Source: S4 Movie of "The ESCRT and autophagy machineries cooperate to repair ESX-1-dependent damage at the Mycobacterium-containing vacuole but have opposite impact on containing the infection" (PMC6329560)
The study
The authors use the social amoeba Dictyostelium discoideum to study how cells respond to membrane damage, caused either by infection with Mycobacterium marinum or by chemicals. They follow two machineries, ESCRT and autophagy.

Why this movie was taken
It is part of the sterile-damage experiments; no bacteria are present. Living cells were treated with digitonin, a membrane-damaging detergent (2.5–5 µM), added immediately before imaging. Four panels side by side, in greyscale, each show cells expressing one GFP fusion, labelled at the top. Left to right: GFP-Tsg101 (ESCRT-I component), GFP-Vps32 (ESCRT-III component), Vps4-GFP (ATPase acting with ESCRT-III) and GFP-Atg8 (autophagy marker). Brightness reports where the tagged protein is; expression differs between cells. There is no separate membrane marker and no untreated panel. Spinning disc confocal. The printed clock runs from 00:01:00 to 00:20:30 (read as h:min:s), about 30 s per frame; whether clock zero is the moment of digitonin addition is not stated. Scale bar 10 µm.

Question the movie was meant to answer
Does the distribution of each of the four proteins change during digitonin treatment, and if so, when and where in the cell?

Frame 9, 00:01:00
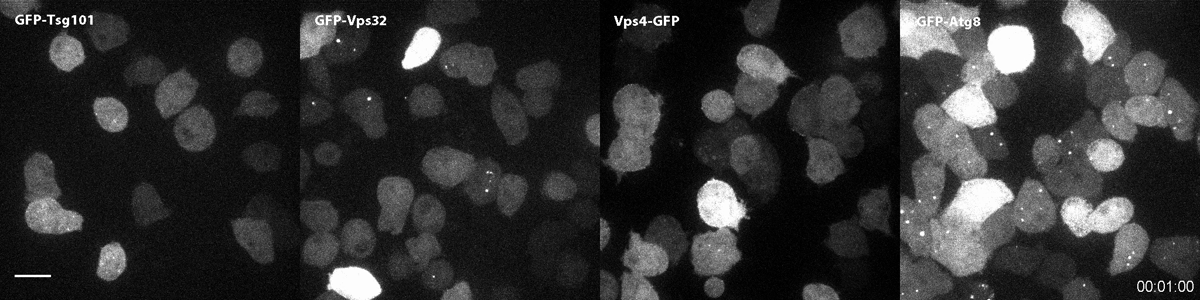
These Dictyostelium amoebae are about to show whether membrane-repair and autophagy proteins move to sites of detergent damage. Digitonin binds membrane sterols and perforates the plasma membrane first, since it arrives from outside. In other eukaryotes, calcium entering through such holes helps recruit ESCRT: ESCRT-I, which includes Tsg101, can act upstream, Vps32 polymerises into membrane-constricting filaments, and the ATPase Vps4 remodels and disassembles them, so that damaged membrane can be pinched off. The same machinery normally sorts cargo at endosomes. Atg8 is lipidated onto forming autophagosomes, so its puncta report autophagic structures.

At 1 min most of each ESCRT protein is still soluble: Tsg101 and Vps4 fill the cytoplasm almost evenly, and Vps32 is diffuse apart from bright dots in a few cells, probably endosomal or fusion-protein clusters. Atg8 already marks one to several puncta in many cells, alongside a large cytosolic pool, consistent with basal autophagy. None of the four clearly lines the cell edge. The cells retain their cytosolic GFP, so they have not been grossly lysed. Because digitonin is already present, this is an early state rather than an untreated baseline, and the brightest, saturated cells could hide small structures.

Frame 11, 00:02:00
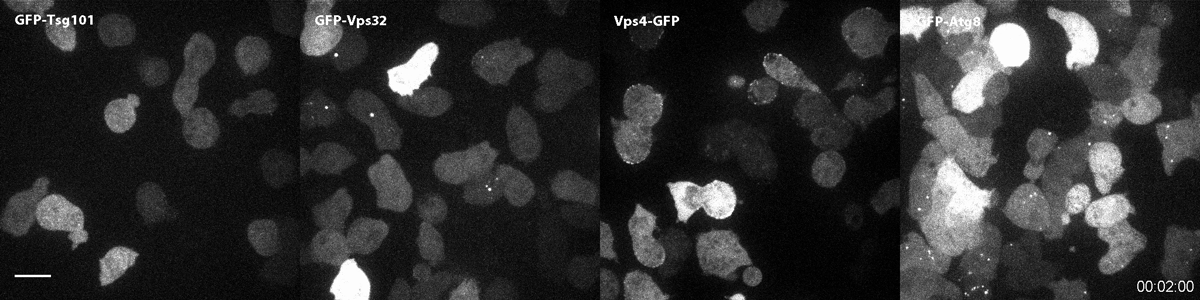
Vps4 is the first of the four proteins to leave the cytosol for the cell surface. Faint dots appear along the edges of a few Vps4-GFP cells at 1:30, and by 2:00 several cells carry rows of discrete puncta at their periphery while much Vps4 stays soluble. Separate spots, rather than an even rim, fit local assembly at many small plasma-membrane lesions, where digitonin arriving from outside would act. Vps4 binds the tails of ESCRT-III subunits, so these spots probably mark ESCRT-III already assembled there.

GFP-Vps32 nevertheless shows no matching edge puncta, only its earlier internal dots, and Tsg101 remains diffuse. Since each marker is in different cells, this does not prove that Vps4 arrives first: tagged Vps32 may incorporate poorly, or those cells may have been damaged less or later. Atg8 puncta come and go within cells without gathering at the edge, as in basal autophagy. Cells in all panels keep changing shape and retain cytosolic GFP, so the damage is still sublethal.

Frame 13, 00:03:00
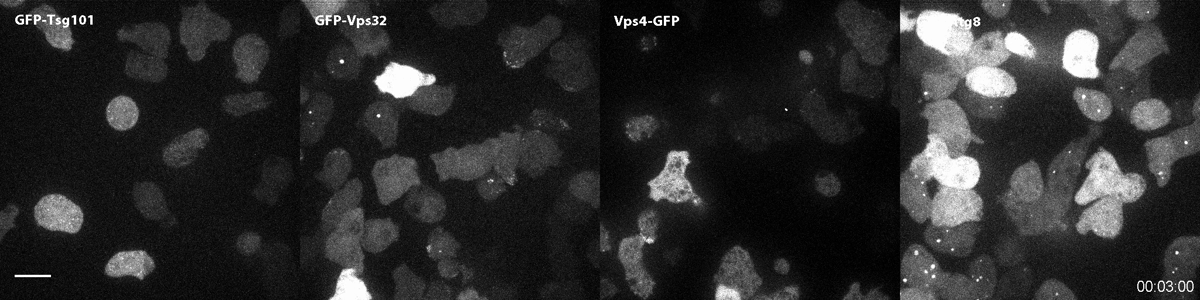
ESCRT-III itself now assembles at the cell surface. From 2:30, GFP-Vps32 forms small puncta along the edge of one or two cells, and by 3:00 several cells carry them, some clustered at one end. These are distinct from the larger, brighter internal dots that were there from the start. Tagged Vps32 can therefore join these sites, which weakens poor incorporation as the reason for its earlier absence and supports reading the Vps4 spots as ESCRT-III assemblies. Its later appearance could still mean that those cells were damaged later.

In some Vps4-GFP cells at 2:30, puncta concentrate at one pole, including the neck and end of a pinched-off-looking lobe. A small round Vps4 cell carries one bright edge spot beside a GFP-free void, probably a vacuole or a blister. Cortical flow may gather sites at a pole, or damage may be local. Whether these patches last cannot be told, because the whole Vps4 field dims and blurs at 3:00 as focus shifts.

Tsg101 remains mostly diffuse, with only faint graininess, and Atg8 puncta still do not gather at the edge.

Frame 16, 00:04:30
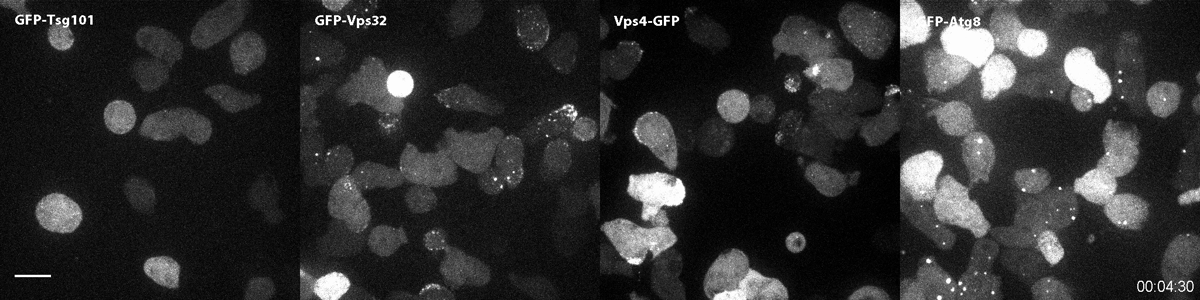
ESCRT-III is accumulating at the surface of more cells, and its assemblies are growing. GFP-Vps32 dots line the edges of several cells that had few or none at 3:00. In one elongated cell, a small cluster at one tip at 3:30 becomes a bright group of puncta by 4:00 and is still there at 4:30, now with dots trailing back along the cell. Brightening while neighbouring cells stay diffuse suggests continuing Vps32 recruitment, from either new lesions or slow turnover at existing ones. Uneven damage or differing expression could explain the contrast between cells.

Vps4 went out of focus at 3:30 and 4:00, so its kinetics are unknown here, and its return at 4:30 supports the focus explanation. Vps4 again marks rows of edge puncta and a dense patch at one pole, matching the Vps32 pattern in separate cells.

Tsg101 remains mostly diffuse and Atg8 puncta show no edge recruitment. One very bright Vps32 cell rounds up but keeps its GFP, so it has not lysed.

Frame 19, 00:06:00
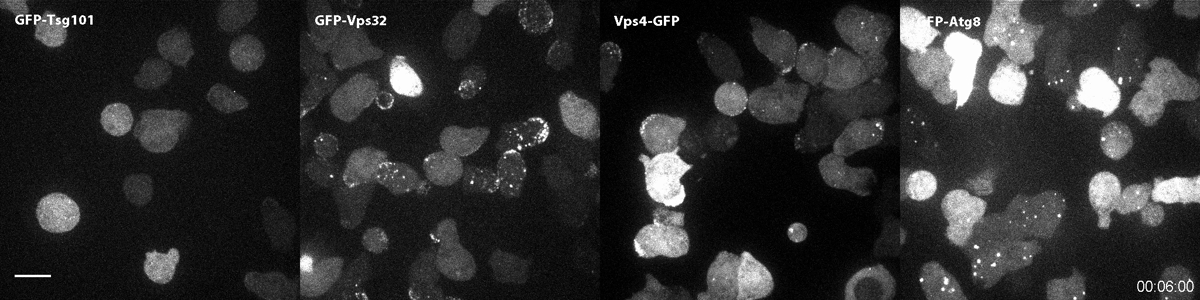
ESCRT-III now covers larger stretches of the surface in damaged cells. In the elongated GFP-Vps32 cell, the assemblies stay clustered at one tip until 5:30, then dot most of its outline by 6:00. A small round cell beside the very bright one is now ringed by Vps32, and several neighbours carry many puncta while others remain diffuse. This probably reflects new lesions plus Vps32 persisting at older ones, though cell movement and rotation also change which surface is in view.

Vps4 holds its polar sites overall while individual patches change. The densest patch is a streak by 5:00 and is not clear afterwards, but a cluster at the tip of another cell persists from 4:30 to 6:00, and a further cell builds a dotted cap from 5:30. The loss of one patch may therefore be disassembly, shedding or movement out of the optical section, not a general decline. In the small round cell, a bright edge spot sits against a GFP-free void at 5:00, fades, and is bright again by 6:00.

Tsg101 shows only faint graininess, and Atg8 puncta still do not line the edge. Several Atg8 cells shrink, dim or vanish between 5:00 and 6:00, leaving haze in places. They may have lifted out of focus, but lysis cannot be excluded.

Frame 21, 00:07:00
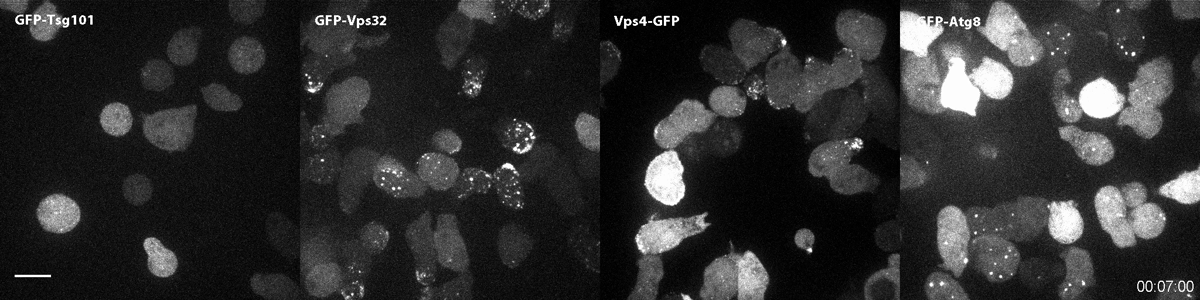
ESCRT-III assemblies are being gathered into dense caps rather than simply spreading. The GFP-Vps32 cell that was dotted around most of its outline at 6:00 rounds up and carries coarse, bright clusters by 6:30. In a nearby cell, Vps32 builds a bright cap at one end while separate dots remain elsewhere. Cortical flow could gather and merge repair sites, though continued polymerisation there would look similar.

Vps4 is also concentrated at poles: one cell's tip dots become a clump by 7:00. In the small round cell, the recurring bright spot moves to another side by 6:30 and juts from the outline at 7:00. This might be budding of damaged membrane or a vacuole pushing at the edge, but release is not seen.

The cells are also becoming calmer. Tsg101 cells are rounder, and their change between frames is less than half that at 2:30; damage could suppress protrusion, though handling or illumination could too.

The very bright Vps32 cell and its ringed neighbour are gone by 6:30. Haze stays where the bright cell lay, which favours its lifting out of focus over lysis. An Atg8 cell likewise sharpens at 6:30, then blurs again. Tsg101 stays diffuse, and Atg8 puncta still show no edge recruitment.

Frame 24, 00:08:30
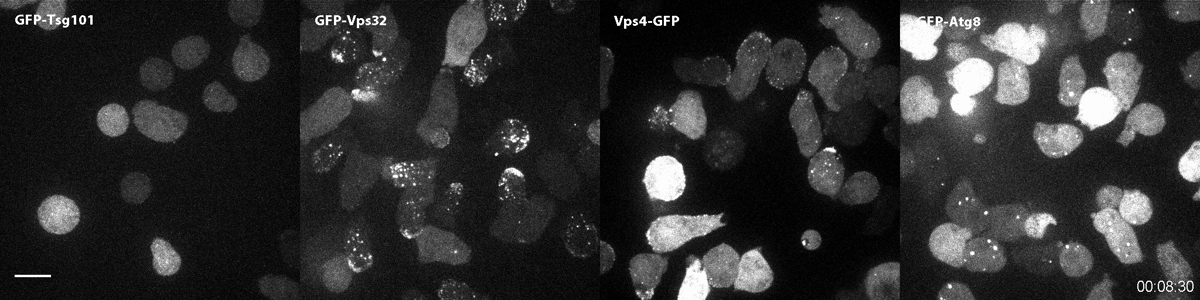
ESCRT-III caps can persist for minutes while new assemblies keep forming elsewhere. One GFP-Vps32 cell keeps its dense cap from 7:00 to 8:30 as dots continue to mark the rest of its body, and more cells now carry coarse puncta or dotted outlines. This suggests that damage continues, or that Vps32 leaves these sites slowly.

Vps4 behaves similarly: one polar clump flattens into a thin edge cap at the same pole by 8:30, while fine puncta are spaced around several other cells. Vps4 turning over as it remodels filaments could reshape the cap, but so could cell rotation. In the small cell the jutting spot is gone at 7:30, leaving a shallow dark pit at that edge; a spot lies on another side at 8:00 and just inside the outline at 8:30. Shedding, rotation and a new site all remain possible.

A very bright Vps32 body comes back into the section near the earlier haze at 8:30. It is probably the cell lost at 6:30, which argues against lysis.

Tsg101 stays largely diffuse. One Atg8 cell gains several puncta, a few near its edge, but no peripheral row forms; slight refocusing could contribute. Another Atg8 cell reappears intact at 7:30 and shrinks away again, which supports vertical movement over lysis for that cell.

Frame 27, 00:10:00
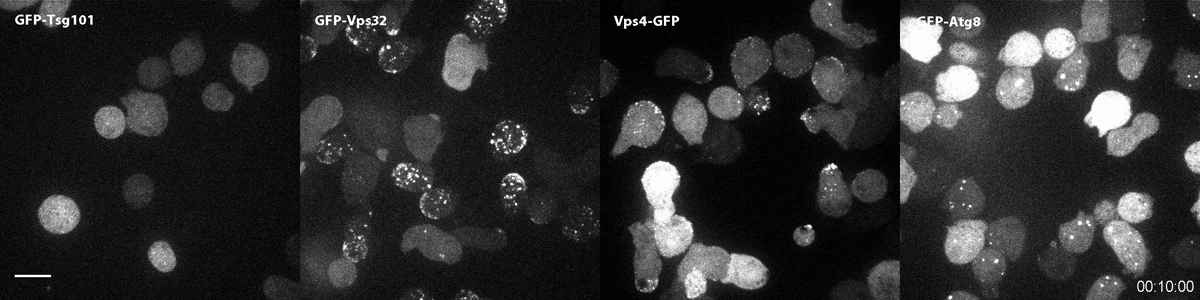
ESCRT-III is now held in coarse, long-lived assemblies in damaged cells. The capped GFP-Vps32 cell keeps its cap to 10:00, and a nearby round cell shows coarser, brighter puncta than at 9:00. The cytoplasm between puncta is dark in such cells. One cell that turned punctate had lost roughly 60% of its diffuse signal between 1:00 and 6:00, while a diffuse neighbour measured from 5:00 has not dimmed. Assembly may therefore deplete soluble Vps32, although leakage through the damaged membrane or a change of section could contribute. Several neighbours remain diffuse.

Vps4 keeps its soluble pool, and one cap stays at the same pole throughout, breaking into dots and thickening again. By 10:00 another cell's patch sits on a narrowed tip. The small cell's spot fades and a bright one is back at its edge by 10:00, again beside a GFP-free void, so its loss need not mean shedding.

The very bright Vps32 body stays in view to 9:30 and is haze again at 10:00, as vertical movement would give.

Atg8 puncta become more prominent in at least two cells, through new autophagosome formation, clustering or refocusing; some lie near the edge but form no continuous row. Another punctate Atg8 cell shrinks to a faint patch and disappears, so detachment or lysis remains possible. Tsg101 stays diffuse.

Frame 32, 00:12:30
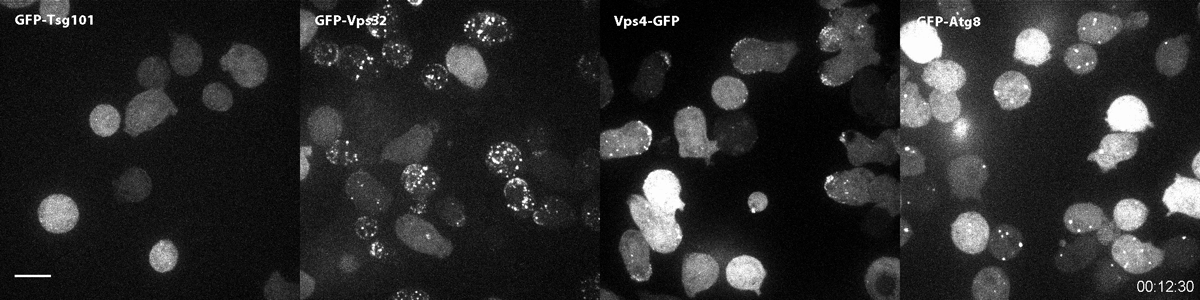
Damaged cells are maintaining their ESCRT-III assemblies rather than clearing them. Several GFP-Vps32 cells keep coarse puncta from 10:00 to 12:30, and more small round cells carry them. Most neighbours with diffuse Vps32 show little response, but one shows a thin Vps32-rich edge at one end around 10:00–10:30, so a diffuse cytosol does not exclude local assembly. Continuing damage or slow disassembly could explain the persistence; whether the membrane is resealed cannot be seen here.

Vps4 also stays at the edge, alongside its soluble pool. Several cells keep or form a dotted cap at one pole as they elongate. One of them carries a dense patch on a narrowed tip with a round GFP-free void directly behind it from 10:30 to 12:30. A vacuole at that pole or a membrane blister would look like this, and either could put Vps4 on a membrane other than a plain surface lesion. In the small cell, the spot is weak at 10:30, juts from the outline from 11:00 to 12:00 and lies at another edge by 12:30, without visible release.

In one Atg8 cell, several puncta drop to about two by 11:30–12:00, then number about five at 12:30, so movement through the optical section may explain some apparent gains. None form a peripheral row. Tsg101 remains diffuse, and many cells still change shape and retain GFP.

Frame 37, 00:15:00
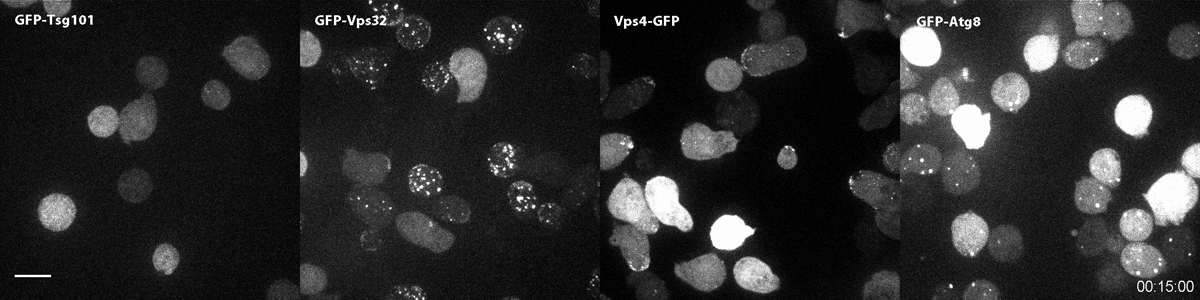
Damaged but motile cells appear to collect ESCRT sites at their trailing ends. One Vps4-GFP cell carries a broad dotted cap at 12:30; as the cell moves away from that end, the cap compacts into a dense clump by 14:00, then narrows and breaks into smaller spots by 15:00. In another, dots gather at the tip opposite its ruffling end, are strongest at 13:30–14:00, then weaken by 14:30. Vps32 shows the same pattern: a crawling cell with an otherwise diffuse cytosol carries a thin bright rim at its rear from 13:30 to 15:00. Rearward transport could explain this, but in Dictyostelium the cortex can flow while surface beads and membrane proteins stay put (PMC12849310), so the cell may instead advance away from fixed sites, or recruit at the rear. The final weakening of Vps4 could be disassembly, dispersal or rotation, and no release is seen.

Coarse GFP-Vps32 puncta persist in several rounded cells. A few small punctate cells fade or vanish, so their loss of puncta cannot be called disassembly.

A very bright Vps4 cell and an Atg8 cell sharpen from haze into whole cells with protrusions, probably by settling into the plane, so their brightness is not recruitment. Atg8 puncta still form no peripheral row, and Tsg101 remains diffuse.

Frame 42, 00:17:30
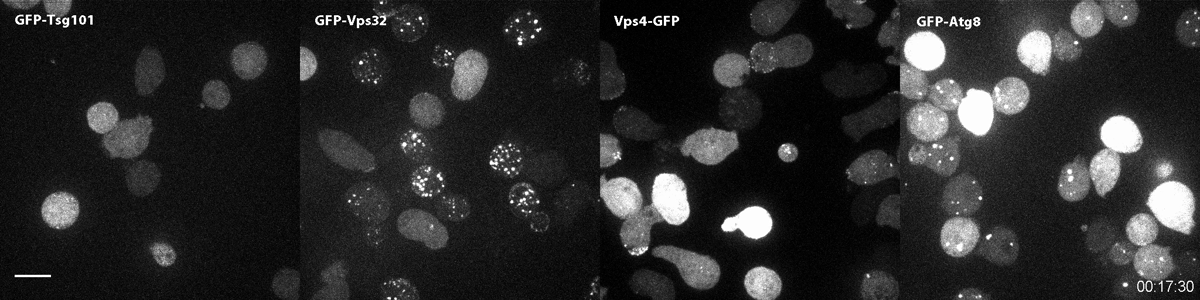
ESCRT sites stay at one pole while the rest of the cell remodels, which fits collection at the rear. One Vps4-GFP cell keeps a dense group of puncta at the same end from 15:00 to 17:30; the group tightens by 16:30, and by 17:30 the cell has a protrusion near its opposite end. The crawling Vps32 cell also keeps its small rear rim to 17:30. Attachment to the rear cortex could hold the sites there while Vps4 exchanges with its soluble pool, though neither is measured. In the small cell, the edge spot lies against a round GFP-free void in several frames from 15:30 to 17:00, and at 17:30 the Vps4 lies inside the outline and no void is seen. A vacuole swelling and emptying, rotation or uptake could explain its comings and goings.

Coarse GFP-Vps32 puncta persist in rounded cells, while diffuse neighbours elongate and crawl, so responses remain uneven. A very bright Vps4 cell repeatedly extends and retracts knobs. A small Vps4 ring appears beside another bright cell at 16:00–16:30 and then disappears; it may be a protrusion crossing the plane, and shedding is unproven.

Atg8 puncta form no peripheral row. Tsg101 stays mostly diffuse, although one small cell looks grainier internally by 17:30.

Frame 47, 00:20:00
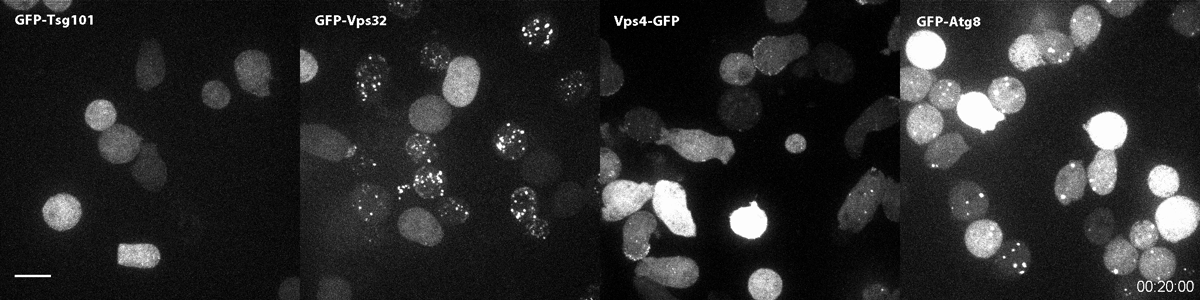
Damaged cells still hold ESCRT-III in puncta near the end of the movie, so any clearing is slower than this recording or is offset by new damage. Coarse GFP-Vps32 puncta persist in the same rounded cells, although the number in the field is about a quarter below its level at 12:30, through merging, loss of cells from view or slow disassembly. The crawling diffuse cell keeps a bright Vps32 spot at its trailing tip. From 18:00, small groups of Vps32 dots also appear in the gaps behind that tip and beside a rounded cell, with no clear cell outline around them. They could be shed membrane, but a thin or very dim cell crossing the section is equally possible.

Vps4 shifts in places: the dense polar group loosens into a dotted edge at the same end, and another cell shows a fine dotted line along one side, clearest from about 19:00. Spreading, partial disassembly or rotation could each explain this. The small Vps4 cell replaces its single large spot with several small dots by 18:30, and these persist, fainter, to 20:00, so its Vps4 has dispersed rather than simply become diffuse.

The small Tsg101 cell that looked grainy at 17:30 enlarges into a broad, nearly even cell, so its graininess probably came from a section near its top or bottom, not recruitment.

Atg8 puncta shift and change number within 30 s, as mobile autophagic structures crossing the plane would; some touch the edge, but no peripheral row forms. One Atg8 cell brightens as it enters focus.

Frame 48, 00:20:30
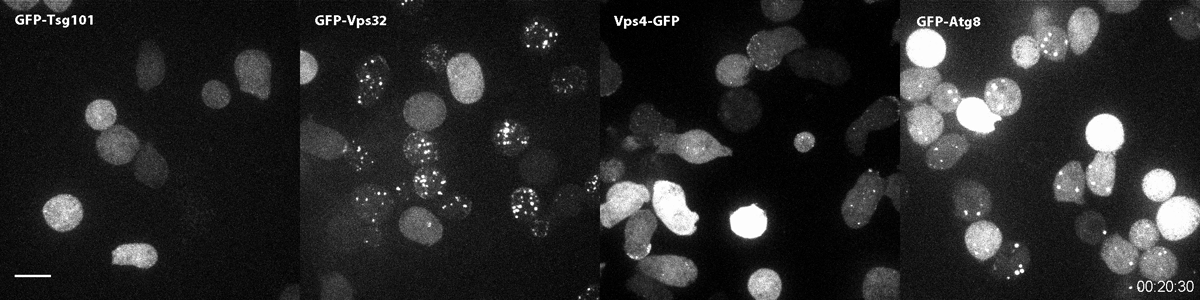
ESCRT-III and Vps4 remain assembled on damaged cells as the movie ends, with no sign of a general return to the cytosol. The same GFP-Vps32 cells keep their coarse puncta at 20:30 while diffuse neighbours stay mostly diffuse, and Vps4 still dots the edges of several cells. Many Vps32 puncta lie inside the outline, and without a membrane marker they could be on the top or bottom surface, or on endosomes. The group of Vps32 dots behind the crawling cell is larger at 20:30, still without a clear outline of its own.

Atg8 puncta rearrange within 30 s, one cell going from two to three, still without a peripheral row. Its very bright neighbour retracts a small knob and rounds up, so that cell is still intact.

Overall, Vps4 and Vps32 gather in puncta from about 1:30 and 2:30, while Tsg101 shows no clear recruitment. That does not show an ESCRT-I-independent route: at laser wounds in Dictyostelium, Vps4 recruitment depended on calcium and was lost without Tsg101 (PMC7226253). Tsg101 may act in small or brief amounts hidden by its cytosolic pool, or digitonin damage may differ from a laser wound, for example by relying more on ALIX.

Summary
Digitonin perforates sterol-containing membrane, and Dictyostelium answers by moving late-acting ESCRT proteins from the cytosol to discrete sites, many at the cell edge. In other systems, ESCRT-III filaments are thought to constrict damaged membrane so it can be shed, and Vps4 remodels them. At 1:00 the four proteins are largely cytosolic, apart from Atg8 puncta and a few internal Vps32 dots. Vps4 dots the edges of some cells from about 1:30, and Vps32 from about 2:30. By 4:30–8:30 more cells respond, sites gather into polar patches or caps, and cells round up and move less. Vps32 puncta are most numerous near 12:30 and persist, coarse and often inside the outline, to 20:30. Vps4 forms finer edge dots and shifting caps, some beside GFP-free voids, and keeps a large soluble pool. Tsg101 stays diffuse, and Atg8 puncta come and go without lining the edge. Many cells retain GFP, so damage is often sublethal. Shedding and resealing are not demonstrated.

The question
Largely answered for Vps4 and Vps32, which clearly redistribute: to puncta from about 1:30 and 2:30, plainly at 4:30 and 8:30, and still at 15:00 and 20:30. Vps4 puncta are enriched near the edge. Atg8 is already punctate at 1:00; its density shows no steady rise and its puncta are not enriched at the edge. The same study's LLOMe (lysosome-damage) movie helps here: before treatment, Vps4 and Vps32 cells show no edge rows, and after it Atg8 clusters strongly, so that reporter can respond. Tsg101 shows no clear change in either movie, so its silence is weak evidence; Vps4 needs Tsg101 at laser wounds in Dictyostelium (PMC7226253). The order of Vps4 and Vps32 is unresolved because they are in different cells, although Vps4 also appears first in the LLOMe movie. Without an untreated panel, a membrane marker or a known addition time, true onset and plasma-membrane location are not proven here. In the study's annexin V movie, Vps32 does gather at the edge beside annexin-labelled patches after digitonin, and one such patch separates from the cell.

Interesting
1. Vps4 sites gather at one pole, apparently the rear of some moving cells (12:30–17:30), and a crawling Vps32 cell carries a similar rear rim (from 13:30). The sites may be transported, or the cell may advance away from them, since Dictyostelium membrane need not follow cortical flow (PMC12849310). Moderately sure of the pattern, unsure of the cause. Test: track sites with a membrane dye and a front marker, with and without actin or myosin II inhibition.

2. Some Vps4 patches sit against a round GFP-free void, and in one small cell a spot repeatedly vanishes, returns and juts out (2:30–17:30). The void may be a vacuole or a membrane blister. Sure of the pattern, unsure of the structure. Test: co-image Vps4 with plasma-membrane and contractile-vacuole markers at a few seconds per frame.

3. Responses are uneven: strongly punctate Vps32 cells have dark cytoplasm, while brighter diffuse neighbours show few puncta. One cell lost about 60% of its diffuse signal between 1:00 and 6:00 as it turned punctate, so assembly may deplete the pool, but leakage or a focus change could contribute. Moderately sure of the loss in that cell. Test: measure dye entry and total Vps32 in whole-cell stacks, and wash out digitonin.

